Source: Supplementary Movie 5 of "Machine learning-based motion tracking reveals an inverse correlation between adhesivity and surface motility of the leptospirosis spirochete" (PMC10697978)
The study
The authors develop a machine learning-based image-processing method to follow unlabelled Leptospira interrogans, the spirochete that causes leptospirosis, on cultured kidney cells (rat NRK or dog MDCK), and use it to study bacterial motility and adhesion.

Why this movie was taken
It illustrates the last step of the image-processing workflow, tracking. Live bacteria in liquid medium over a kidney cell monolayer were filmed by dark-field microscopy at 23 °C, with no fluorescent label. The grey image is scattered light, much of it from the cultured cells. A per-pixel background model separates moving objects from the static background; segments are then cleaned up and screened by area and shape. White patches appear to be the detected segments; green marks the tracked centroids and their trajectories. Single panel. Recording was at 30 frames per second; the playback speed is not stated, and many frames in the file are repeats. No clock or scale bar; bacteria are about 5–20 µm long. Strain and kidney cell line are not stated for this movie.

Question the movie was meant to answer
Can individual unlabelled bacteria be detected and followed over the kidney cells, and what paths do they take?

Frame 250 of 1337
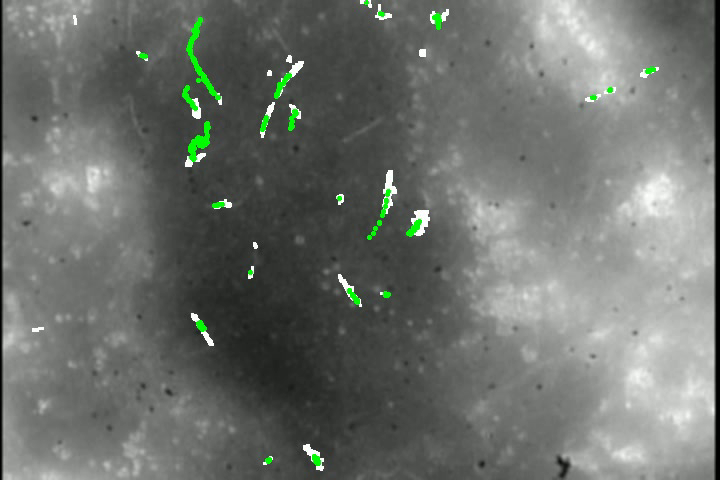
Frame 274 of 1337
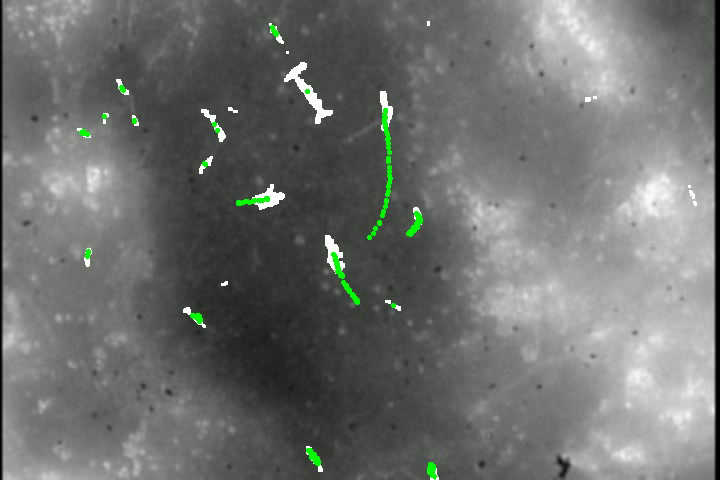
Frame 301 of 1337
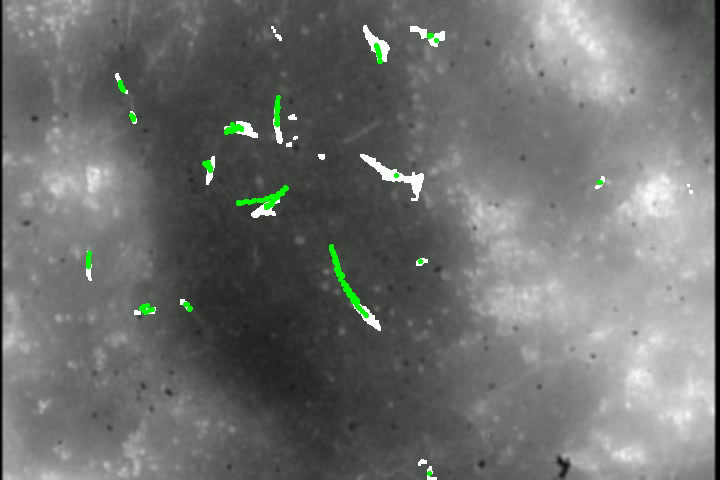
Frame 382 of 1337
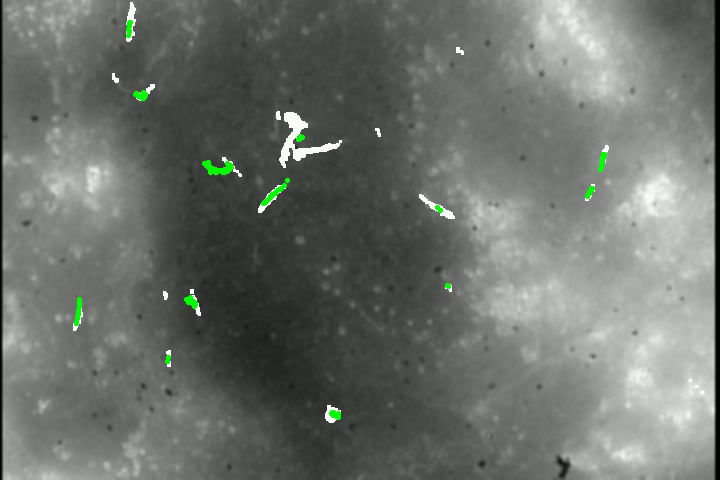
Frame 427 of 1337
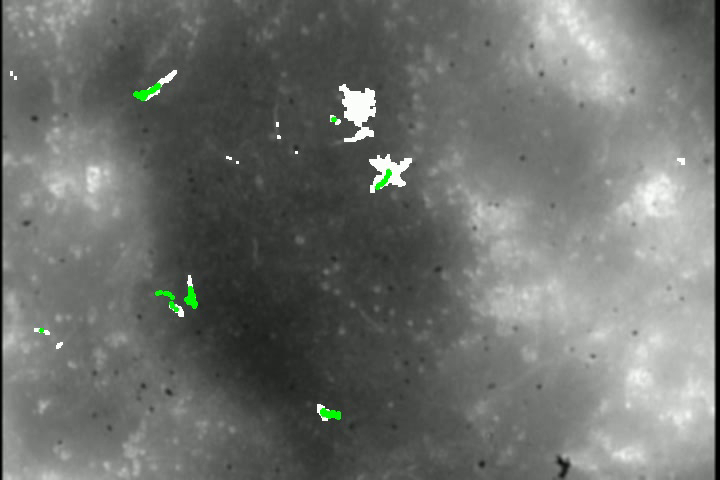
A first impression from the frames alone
Two held bacteria leave their sites and return along the same line several times. The upright filament slides along its own axis and comes back to nearly the same place at about frames 295, 412, 595 and 757. The resident returns at about 427 and 745. Simple crawling with random reversals would let the position drift over successive trips. Repeated return suggests a residual tether, a groove or ridge in the host surface, or regular motor switching. The motion is seen in the frames; the cause is inference.

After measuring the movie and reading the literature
Two leptospires slide past one fixed point
In one recording, two leptospirosis bacteria on kidney cells repeatedly slid about one body length back and forth past a fixed point, usually stopping when either end reached it, as if held by one bond that can travel along the bacterium; the bond itself was not seen.

What cannot be shown comes first. The bond is invisible, there is one recording, and no mutant, fixed-cell or glass control exists. A frame-by-frame common-point test failed for both cells (peaks 0.61 and 0.60), partly because faint ends drop below threshold.

Repeated return is real. Supplementary Movie 1 is the unprocessed form of the same recording, in exact register, so both filaments can be followed without the overlay. The upright one rests in a lower or upper station and slides along its axis between them. Its line is not conserved: the free end points over about 80 degrees below and 65 above. A point is conserved: in 11 of 11 holds one end lies there, the top end in 6 of 6 lower holds and the bottom end in 5 of 5 upper ones. Those ends scatter by 3.7 px, free ends by about 17-21 px on each side, and no other choice of ends comes within 12.7 px. Nine of 11 runs covered about one body length (46.5 px); two belong to one excursion that turned part way. The oblique cell has an end near one point in 7 of 9 holds and the point mid-body in 2.

This disfavours a groove for the upright cell. It does not reject a reversing walk on return error alone: fixed-size steps match in 8.7% of runs, and the constancy of full trips is partly circular because they were selected as trips between stations. The argument rests on opposite ends meeting one point. The best explanation for these two cells is a fixed site whose bacterial partner slides along the outer membrane. The geometry is seen; the bond, its sliding and motor reversal are untested.

Of six regions examined, two show the behaviour, one crawls without a fixed point, one seems to return from more than a body length away, and two are unclear. So it is not general, and return alone is not diagnostic.

The source paper describes confined crawling, MSD and a many-bond model; I found no report or plot of this in the text read or in Figs 2, 3 and 7. The nearest paper, opened, describes Borrelia crossing a platelet end to end 28 times, stopping at each end and reversing, with sliding receptors proposed. Confinement of Leptospira on kidney cells by reversal is also known. What is left as new is the organism, the host surface and the geometric check, in two cells: a new case of a known kind.

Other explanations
1. Groove or ridge in the host surface: predicts a fixed axis. Against for the upright cell: direction differs by tens of degrees between visits while one end stays put. For the oblique cell the left line repeats and the right one varies, so it is less well excluded. 5% upright, 15% oblique.

2. Reversing walk or regular motor timer. Speed-by-duration steps never reproduced the return precision (0 of 20,000); steps resampled with the part-way runs did so in 1.0%; steps resampled from full trips only in 8.7%. Shuffling speed against duration gave amplitude CV 47% against 4.9%, p=0.00015, but that used only the nine trips chosen because they joined the stations, so it is partly circular. A fixed-step walk is therefore not rejected by return error; the shared end point with changing direction is the argument against it. 8%.

3. Sticky surface patch with many exchanging bonds: explains the point and mid-body holds; explains less well why the cell does not leave when its end arrives. 15%.

4. Different bacteria arriving: kymographs are continuous except where other cells overlap at about 260-285 and 385-400. 3%.

5. Tracker or drift artefact: present in raw frames, drift at most 0.3 px. Under 1%.

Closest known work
Nearest: PMC2237901 (opened and read in full; 'Clocking the Lyme Spirochete', 2008). Borrelia burgdorferi tethered to a platelet made 28 complete crossings from one end of the cell to the other, stopped short at each end, waited, then reversed; crossings 0.55 s, waits 1.71 s. It proposes ligand-receptor complexes sliding along the outer sheath, citing Leptospira bead work. Same: behaviour, end stops, holds, proposed mechanism, and also some changes of direction mid-crossing. Left as new: Leptospira, on kidney cells, in 2 cells, with a geometric check that one point meets opposite ends while the upright body points in different directions.

PMC7419657 (keyword passages): Leptospira on kidney cells limited by frequent reversal; same organism and setting, but no fixed point or body-length limit in the passages read.

PMC8837006 (keyword passages): review of mobile outer-membrane components in crawling, and of back-and-forth motion in viscous media and at gel borders.

Charon 1981 (not opened; cited): beads moving along L. interrogans.

PMC7434897 (abstract only): one cell end in gel increases switching; not a surface tether.

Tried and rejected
Automatic ridge tracking caught the upright cell only from about frame 289 and eroded faint ends; replaced by station medians against the opposite station. In a check end finding failed for several oblique holds (Lf3 merged with the background shadow), so oblique numbers come from checks. Common-point occupancy failed for both cells (0.61, 0.60); for the oblique cell 74% within 4 px. The automatic census fragmented or missed residents and gives no frequency. Six regions were viewed as kymographs: 2 show the behaviour; 1 (y 175-230) is a cell crawling with reversals and drifting, with no fixed point; 1 (y 235-340) seems to include a return from beyond a body length; 2 are unclear. The zero probabilities in a check came from pixel rounding (SD of 0) and are replaced by a check. No micrometre or time scale could be recovered.

